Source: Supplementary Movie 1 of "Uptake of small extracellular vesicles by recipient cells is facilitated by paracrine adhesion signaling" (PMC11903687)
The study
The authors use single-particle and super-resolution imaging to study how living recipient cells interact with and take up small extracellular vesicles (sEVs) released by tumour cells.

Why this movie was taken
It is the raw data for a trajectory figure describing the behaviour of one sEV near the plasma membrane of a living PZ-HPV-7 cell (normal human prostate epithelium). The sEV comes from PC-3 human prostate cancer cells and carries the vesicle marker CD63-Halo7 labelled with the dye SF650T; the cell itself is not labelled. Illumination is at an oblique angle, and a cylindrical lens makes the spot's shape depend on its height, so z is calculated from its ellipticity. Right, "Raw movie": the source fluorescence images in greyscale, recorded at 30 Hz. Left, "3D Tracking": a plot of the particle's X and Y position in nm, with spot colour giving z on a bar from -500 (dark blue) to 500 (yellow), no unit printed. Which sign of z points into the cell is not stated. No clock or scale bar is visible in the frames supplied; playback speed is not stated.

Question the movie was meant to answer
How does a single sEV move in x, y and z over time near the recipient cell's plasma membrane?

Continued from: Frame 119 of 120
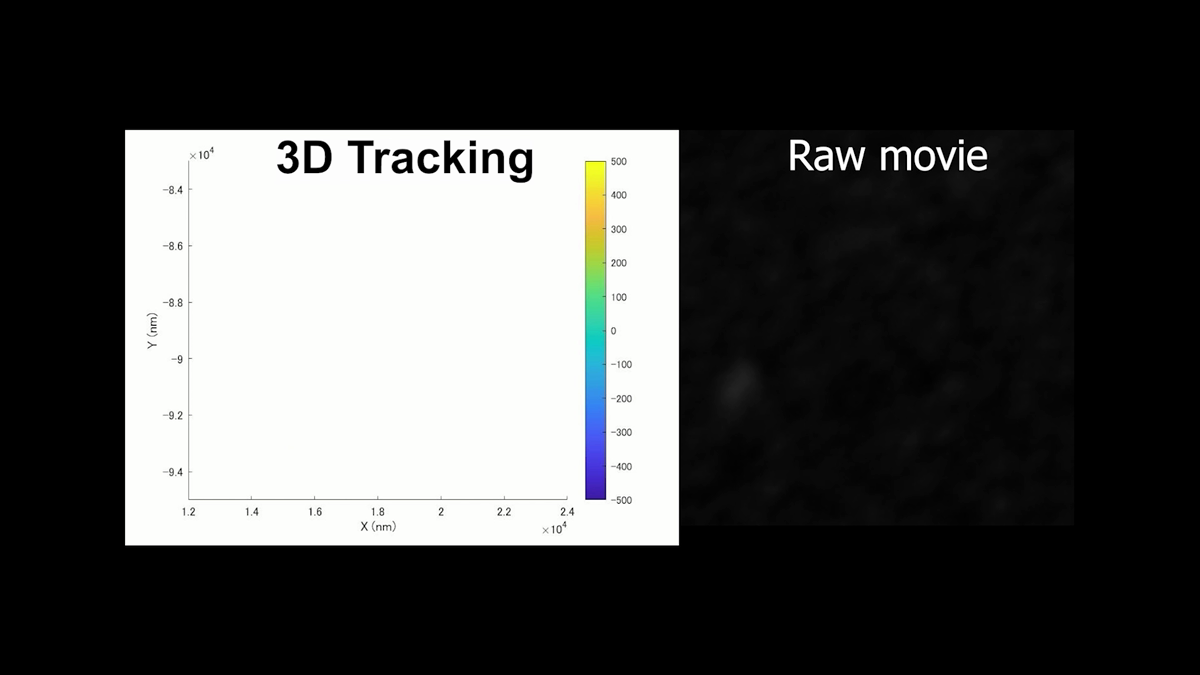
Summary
Small extracellular vesicles usually reach a cell by Brownian motion, bind adhesion molecules, and are then mostly endocytosed. Here CD63-Halo7 reports one PC-3 vesicle near an unlabelled PZ-HPV-7 cell, so contacts must be inferred from motion. The opening card gives 30 Hz for recording and replay, so each frame is one 33 ms exposure, and calls the vesicle attached to the cell. The images run one frame behind the track.

The vesicle is localised from frame 24 to 81 without a break, about 1.9 s, then only at frames 83 and 89. It alternates slow stretches (steps about 0.2 µm or less; frames 40–42, 47–56, 65–67 and 70–75) with faster ones, including a 1.3 µm leap between frames 76 and 77. Height goes to the -500 end three times (around frames 26–28, 33–40 and 59–64) and returns each time, peaking near +380 at frame 80. As its signal fades, the vesicle slows for about 0.25 s, then speeds up and leaves the field by frame 98. A defocused particle, localised once near -500 at frame 107, remains. Hindered diffusion with possible weak contacts fits the single steps, but a steady drift is added to it. No stable capture, fusion or uptake is seen.

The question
The movie answers this partly. Laterally, the vesicle moves by uneven steps with short pauses, yet travels 9.7 µm net in 57 exposures, where a random walk of the same steps would typically give 2.7 µm. Its mean drift is about 5 µm per second, and with that removed diffusion is about 0.8 µm² per second, roughly six to ten times slower than expected for a free particle of 80–100 nm. Other CD63 vesicles tracked in 3D outside HeLa cells gave 0.7–0.9 µm² per second, with membrane-bound molecules at 0.002–0.1 and entry at about 0.2 µm per second (PMC10100414). In the paper's Supplementary Movie 2, vesicles on the plasma membrane shift only about 20–50 nm in 35 ms, against 360 nm here. So stable attachment to the membrane is not what these steps show.

Vertically, it wanders back and forth over most of the ±500 range with no steady progress (returns at frames 40–44 and 64–68, both with a sharpening spot). Values at the -500 end come from broad spots and may be limited by calibration. The sign of z and the membrane position are not given, so approach, docking and entry cannot be told apart by height, and the vesicle's fate beyond the edge is unknown.

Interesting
First, the one-way drift is too long for chance. The defocused particle drifts the opposite way in y at about 1.5 µm per second, and a small particle crosses that way too, so stage drift and uniform flow are unlikely. Flow that differs with height, or motor transport of the defocused particle alone, could fit. Moderate confidence. Test: mean-squared displacement and directional correlation over many tracks, with inert beads at several heights as flow tracers.

Second, the slow stretches may be brief, weak contacts with glycocalyx or matrix that fail to mature; PC-3 vesicles are known to bind laminin through integrins α6β1 and α6β4 (PMC12042775). Low to moderate confidence, since slow diffusion produces pauses by chance. Test: compare pause durations with simulated diffusion, on cell-free glass, and after blocking α6 integrins or digesting the glycocalyx, with the membrane labelled.

Third, between frames 65 and 67 the vesicle changes height by nearly 200 with almost no lateral movement. It could be sliding along a steep membrane fold, but chance is equally plausible. Low confidence. Test: simultaneous 3D imaging of vesicle and membrane, with z error calibrated on beads.

